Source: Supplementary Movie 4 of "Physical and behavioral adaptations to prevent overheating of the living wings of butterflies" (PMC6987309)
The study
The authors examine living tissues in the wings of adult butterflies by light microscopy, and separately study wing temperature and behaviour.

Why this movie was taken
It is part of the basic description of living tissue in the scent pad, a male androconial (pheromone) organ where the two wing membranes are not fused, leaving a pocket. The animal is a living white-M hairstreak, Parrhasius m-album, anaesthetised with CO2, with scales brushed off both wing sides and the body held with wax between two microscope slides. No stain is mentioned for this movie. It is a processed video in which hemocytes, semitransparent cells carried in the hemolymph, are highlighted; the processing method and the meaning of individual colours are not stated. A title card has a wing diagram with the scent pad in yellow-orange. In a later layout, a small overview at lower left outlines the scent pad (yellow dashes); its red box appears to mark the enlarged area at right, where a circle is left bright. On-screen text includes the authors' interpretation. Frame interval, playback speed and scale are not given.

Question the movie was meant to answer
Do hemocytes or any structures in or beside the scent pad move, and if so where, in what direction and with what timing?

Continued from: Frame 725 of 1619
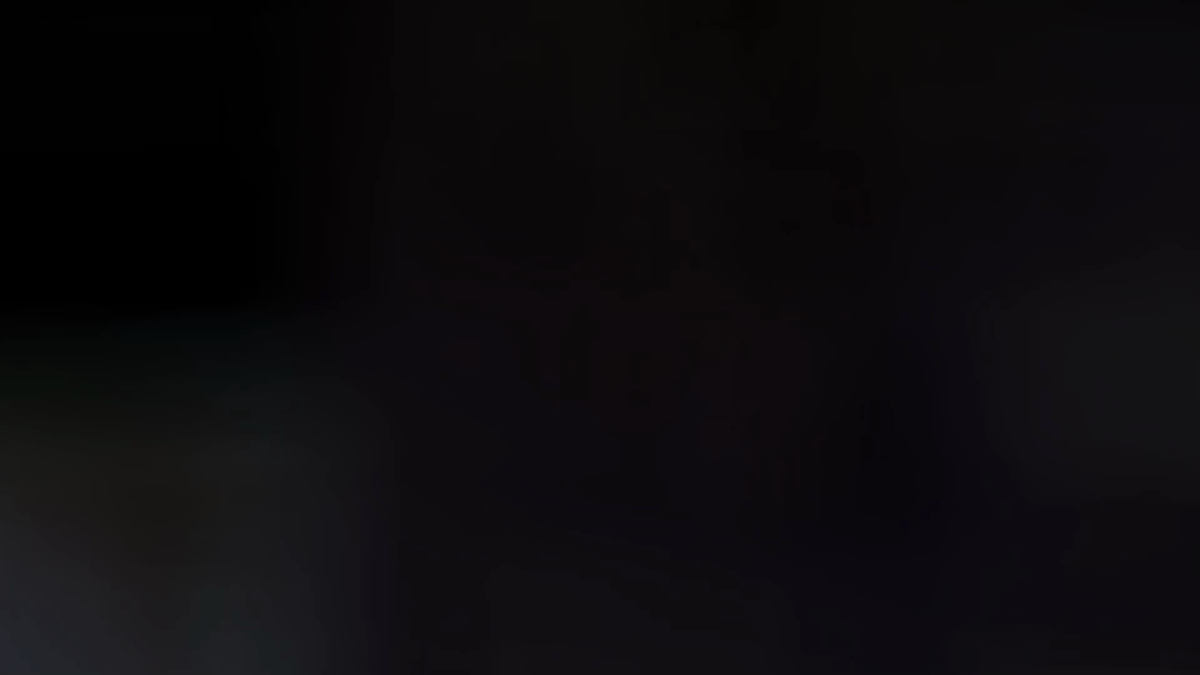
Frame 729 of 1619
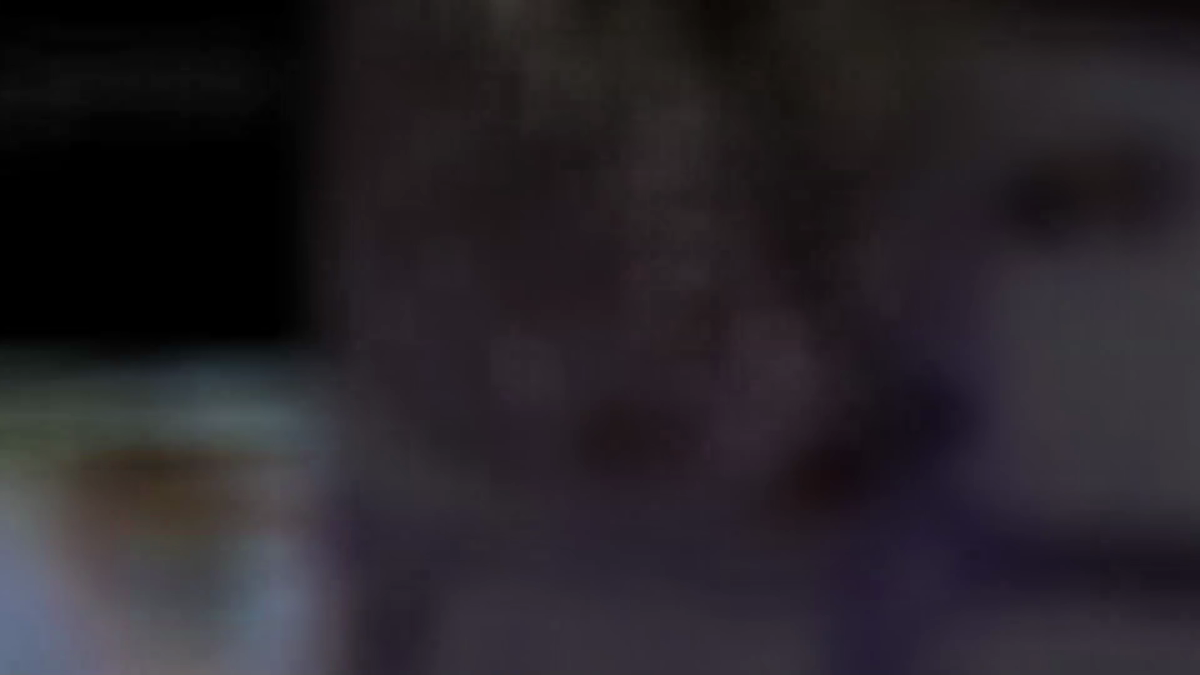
The scent pad is coming back into view at a different place or scale, but its tissue is still too dim and blurred to show any hemocyte, flow or contraction. Everything brightens together as the edit fades in, so none of this change is physiological.

The small overview now holds a brownish patch within paler wing, probably the pad itself, where unfused membranes, living cells and any remaining scales would absorb more light than thin fused membrane. The enlarged tissue is mostly dark and mottled, perhaps because it is thick or lies near a vein.

I suggested that the pale patch might be the circle left bright, but it now looks straighter-edged and bordered by dark bands, more like a panel of thin membrane between veins. No structure has yet been singled out, so a local pump remains untested and one-way flow stays the working reading.

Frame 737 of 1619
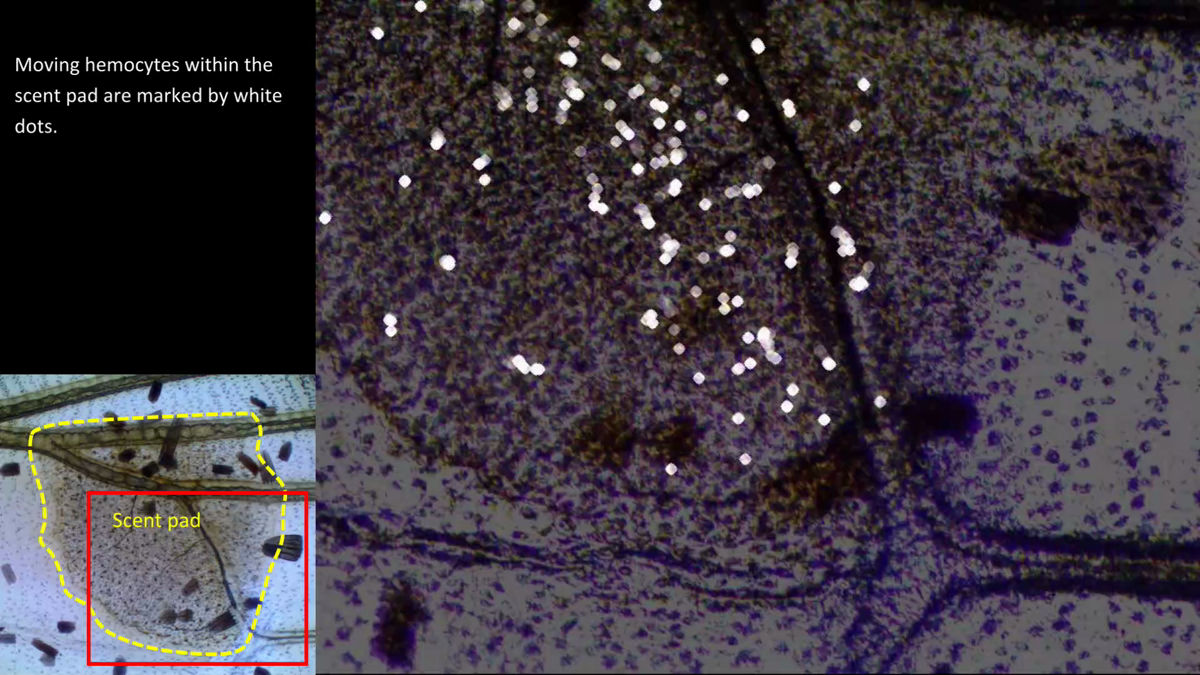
The scent pad's hemolymph also perfuses its rear half, and this view shows where the stream seems to be heading. Dozens of hemocytes form a wedge beside the branch, broad near the front and narrowing toward the spot where the branch meets a pale-centred vein at the pad's rear distal corner. That makes the junction a plausible drain, although no cell is seen entering it. Clear faint-to-bright chains beside the branch mostly point rearward, but this glimpse is too short to test direction afresh.

Hemocytes are nearly absent beyond the pad, where the dense stippling, probably scale sockets and their cells, gives way to sparse sockets. This fits fluid confined by fused membrane, though only cells within the pad may have been marked. The proximal side of the pad holds few cells, so flow is probably uneven within the pocket too.

My guess that this scene would single out a local pump was wrong: it extends the flow map. Because the branch joins a vein, it may be a crossvein, perhaps carrying a trachea.

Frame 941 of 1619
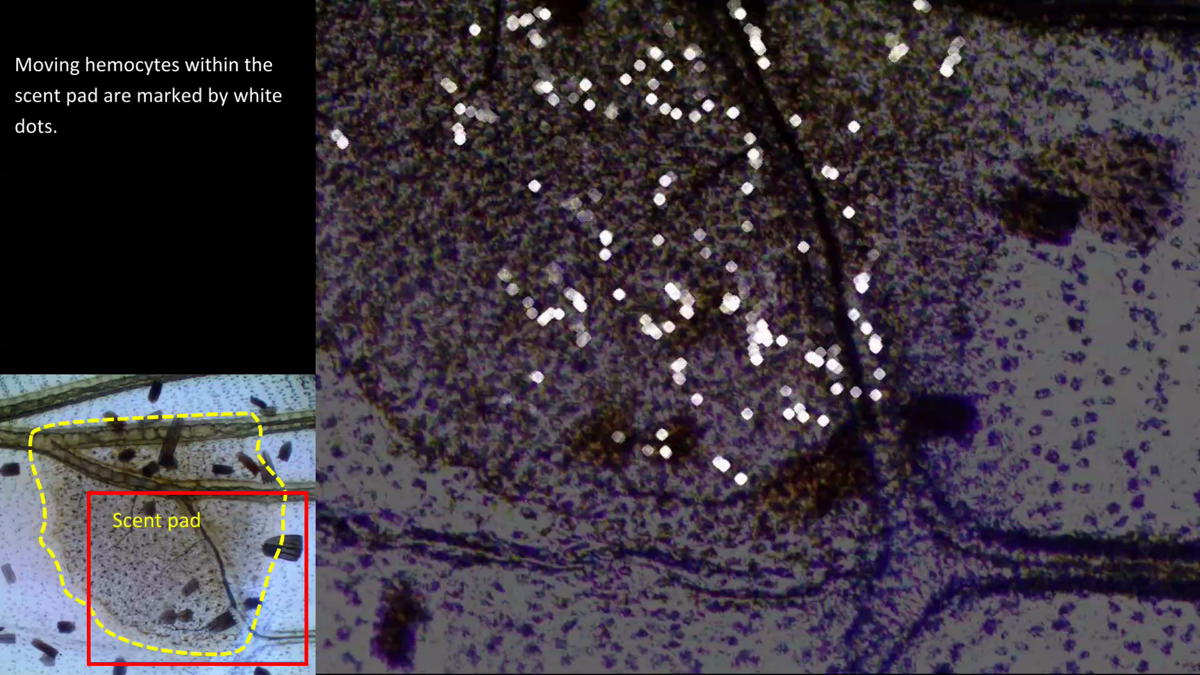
The scent pad's hemolymph converges on its rear distal corner from both sides of the branch, and the tissue at that corner beats. The membrane where the branch meets the adjoining vein shifts rhythmically about every 22–23 frames, some nine times here, by only about a pixel, while pad and membrane farther away show no such rhythm. The rear-margin vein and the start of the outgoing vein quiver with it. This is the first direct sign of a local pump.

Hemocytes in the middle of the pocket move rearward, while those on the proximal side curve distally along the rear margin. One hemocyte crosses the distal strip alone (about 841–889), curving from the front back toward the files beside the branch, so that strip is perfused too. It moves in jerks, with its longest steps about one beat apart. Across the whole view, hemocyte movement also rises and falls with the corner's beat, by roughly a third, so the stream is pulsatile.

Hemocytes keep arriving without building up at the corner, so they probably leave there, although no mark yet appears in the adjoining veins. A shared rhythm does not by itself show whether the corner sucks fluid in or is rocked by pressure from elsewhere. No sustained reversal is evident.

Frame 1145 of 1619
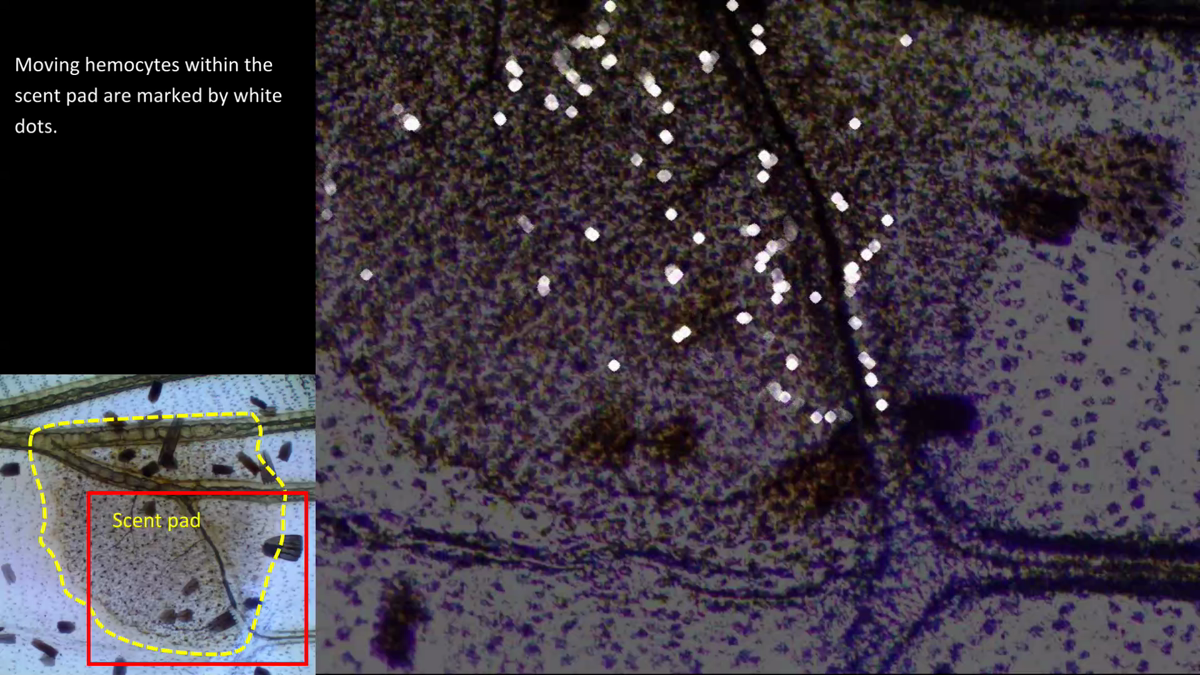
The scent pad's outlet now shows itself: a hemocyte appears in the vein just beyond the rear distal corner and runs outward along it, away from the pad (about frames 1045–1070). It takes its longest step as it first appears, then slows to short ones within about one beat of the corner, as expected of a cell ejected by a pulse. Its passage through the junction itself is not marked, so its origin in the pad is inferred.

The corner keeps beating about every 22–23 frames, some nine times here, and hemocyte movement through the view still strengthens and weakens with it. The pulses are therefore regular, and they match a structure at the downstream end. Over a longer time, marked cells near the corner increase until about 1030–1050 and then fall by roughly half, while the front thins and refills by the end. Fewer cells arriving or weaker detection could explain that slower change.

The proximal-side route is clear, with well-spaced chains curving along the rear margin toward the junction, so the pocket has persistent paths on both sides of the branch. A pair of marks lingers by the dark scale near the corner, then disappears, so hemocytes may briefly stick or jostle where the space narrows. No sustained reversal is evident.

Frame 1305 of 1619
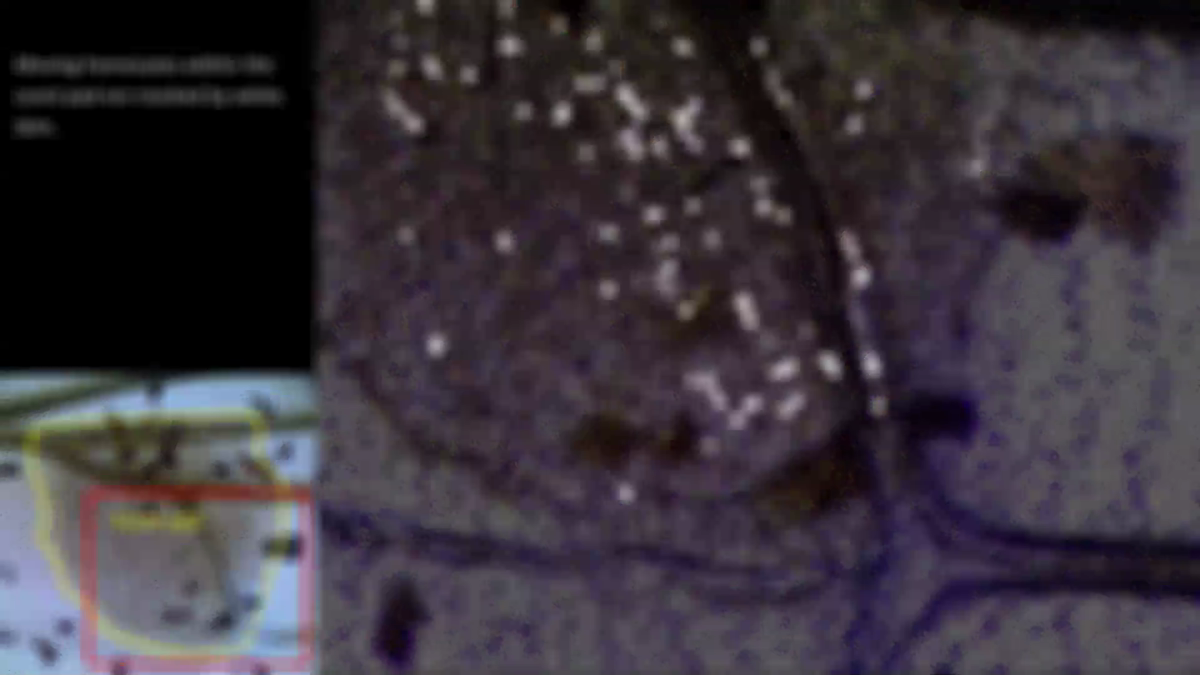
The scent pad's hemolymph still flows toward its beating rear distal corner, and the pulsatile stream continues. The junction tissue moves about every 22–23 frames, six or seven times here, and hemocytes again tend to move most when it is drawn inward and least when it relaxes outward.

A slower unevenness is only suggested. Cells crowded near the front are followed by a packed middle, then by more cells near the corner, as if a dense group drifted rearward over several beats. Separate cells may make up each crowd, so it may reflect uneven hemocyte arrival more than pumping.

Direction is clearest in a long chain that slants across the middle toward the branch, bright end leading. Other chains again curve along the rear margin toward the junction. On the branch's distal side, hemocytes form a close file that later extends rearward, so the branch probably borders a narrow lane, and another cell again travels rearward through the outer distal strip.

Marks still stop near the corner and none shows in the outgoing vein during this stretch, so most drainage goes unrecorded. I see no sustained reversal. The final blur is an edit; cells remain throughout the pocket as it begins, so the flow has not visibly stopped.

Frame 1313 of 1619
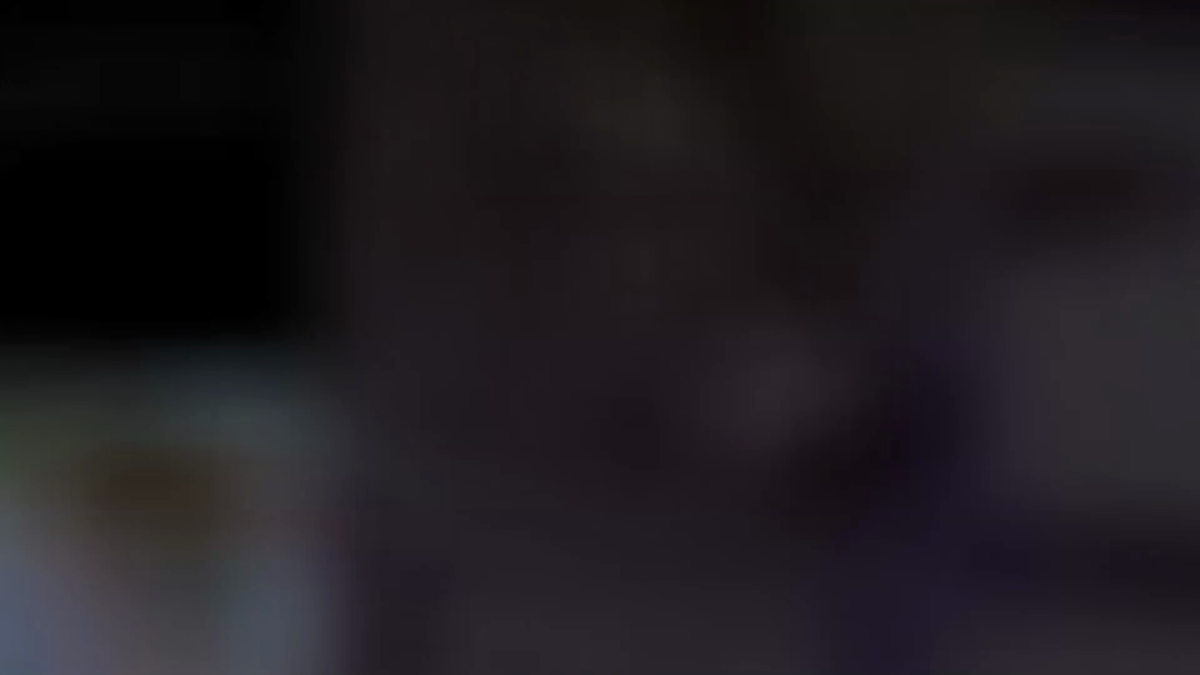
The scent pad gives no new evidence on flow here, because the edited fade hides the hemocytes, the branch and the rear corner together. The pale haze that outlasts the individual cells near that corner is the blurred remnant of the hemocytes crowded there at the last clear view, so it does not show hemolymph pooling or the drain backing up.

Across the two sequences, hemocytes travelled rearward through the pocket and converged on the junction, which beat throughout the second sequence in step with their movement. A local pump therefore has direct support as a moving structure. What is still missing is proof that it drives the stream, since a thoracic pressure wave could move the hemocytes and rock a soft corner together. The circled area described for a later layout has not appeared yet; a beat that stays largest in one small structure and weakens along the neighbouring veins would favour a pump at that place.

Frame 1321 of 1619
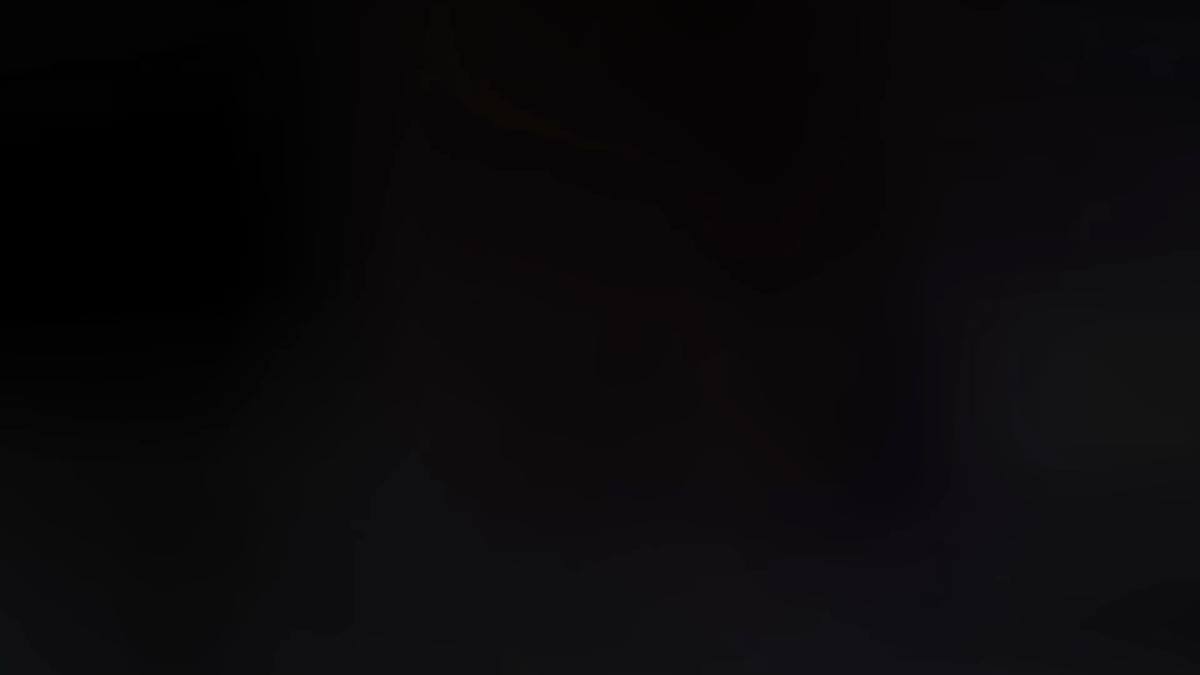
The scent pad shows no flow or contraction here, because the view of its rear corner fades fully to black and a third view is only starting to emerge. Neither hemocytes nor vein walls can be resolved, so the break says nothing about whether perfusion continued, and the new view cannot be joined to the old one in time.

The emerging scene has one paler area beside darker, probably thicker or more pigmented tissue. It could be the circle left bright over a chosen structure, but a similar guess failed at the last transition, and thin membrane between veins would look much the same. One-way, pulsatile flow toward a beating rear distal corner remains the working account, and whether that corner drives the flow is still untested.

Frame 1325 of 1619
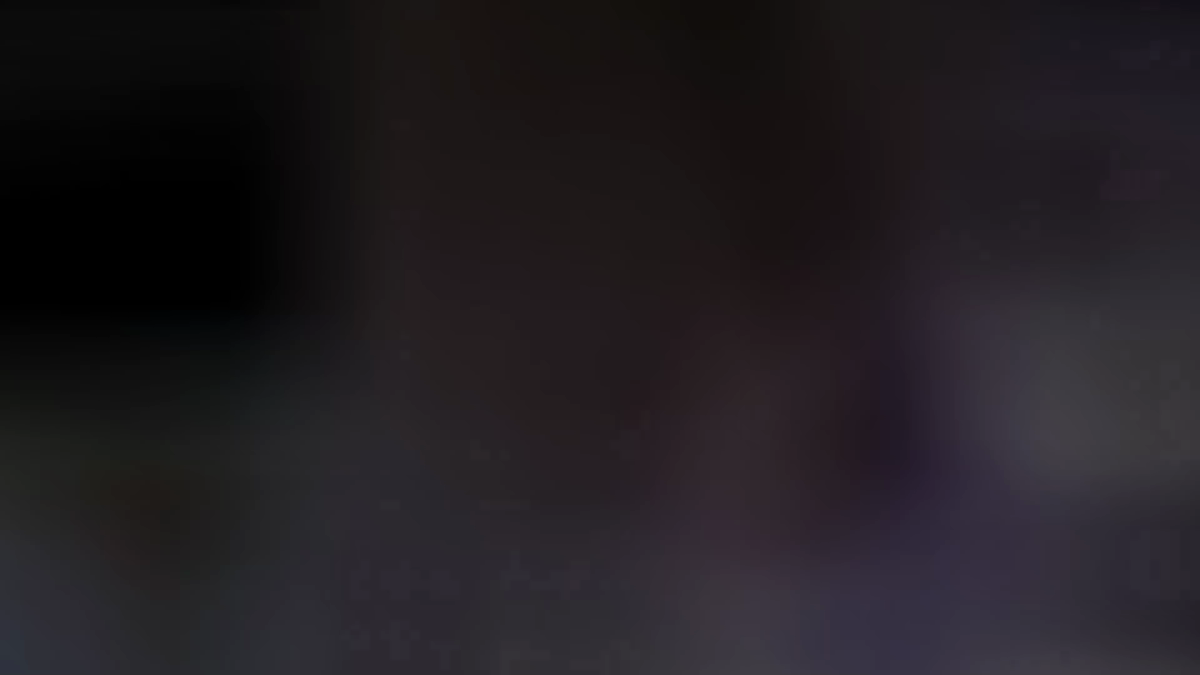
The scent pad still shows no hemocytes, flow or contraction, because the third view is only fading in and the tissue brightens almost everywhere together, which is editing and not physiology. The upper-left area stays black while the rest lightens, and it has no resolved structure, so it cannot be read as an empty or unperfused part of the wing.

The broad dark area beside a paler one could be thicker pad tissue next to thin membrane, but no vein, trachea or pocket margin can yet be identified. The pale area has no clear round edge, so it does not support my suggestion that it is the circle left bright over a chosen structure. One-way, pulsatile flow toward the beating rear distal corner remains the working account. This interval is far shorter than one beat, so it could not show the pulse even if the tissue were clear.

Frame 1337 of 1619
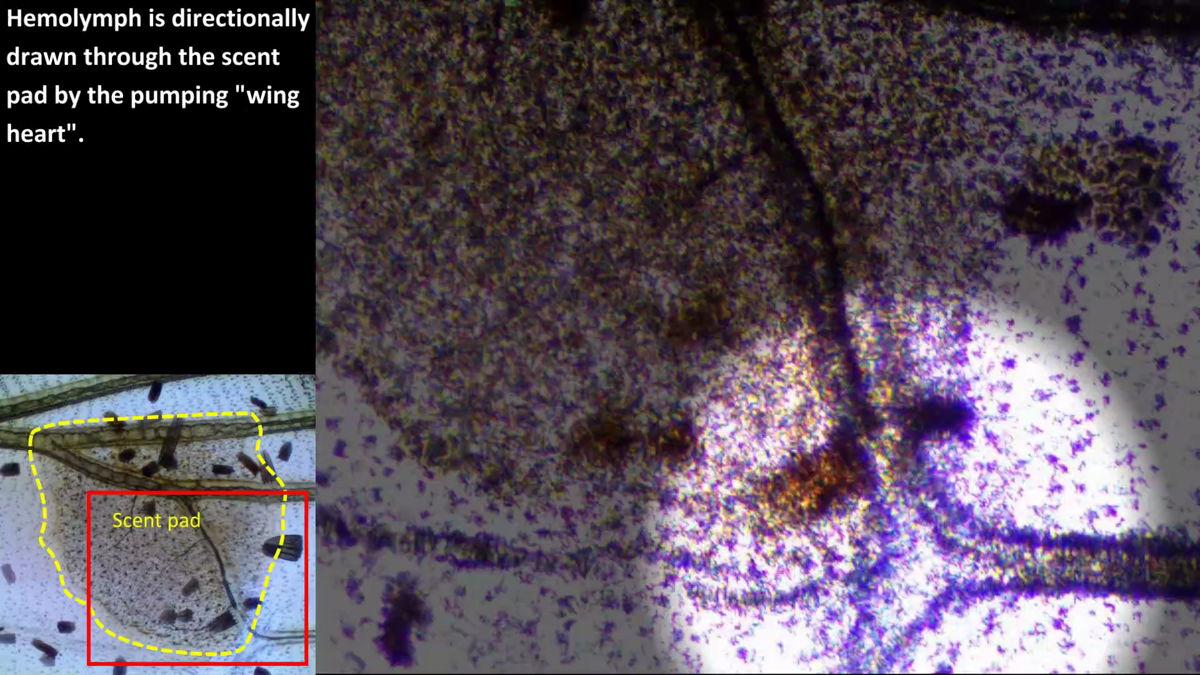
The scent pad's drain and the site of its beat are now singled out together: the bright circle surrounds the rear distal corner, where hemocytes converged and the tissue pulsed in the previous view. The authors' caption says a pumping "wing heart" draws hemolymph through the pad. Suction there would fit the converging streams, and would mean that the pulses in hemocyte movement are pulled from downstream.

This interval is only about half a beat long and much of it is fade, so the pulse cannot be judged yet. A pale channel with paired walls opens beside the end of the branch and joins the adjoining vein, so pocket and vein could connect here, which fits the hemocyte seen running outward along that vein. One-way pumping would probably also need a valve or an ordered squeeze, neither yet seen.

I was wrong to doubt the pale area: it was the circle, and the black corner was only the caption panel.

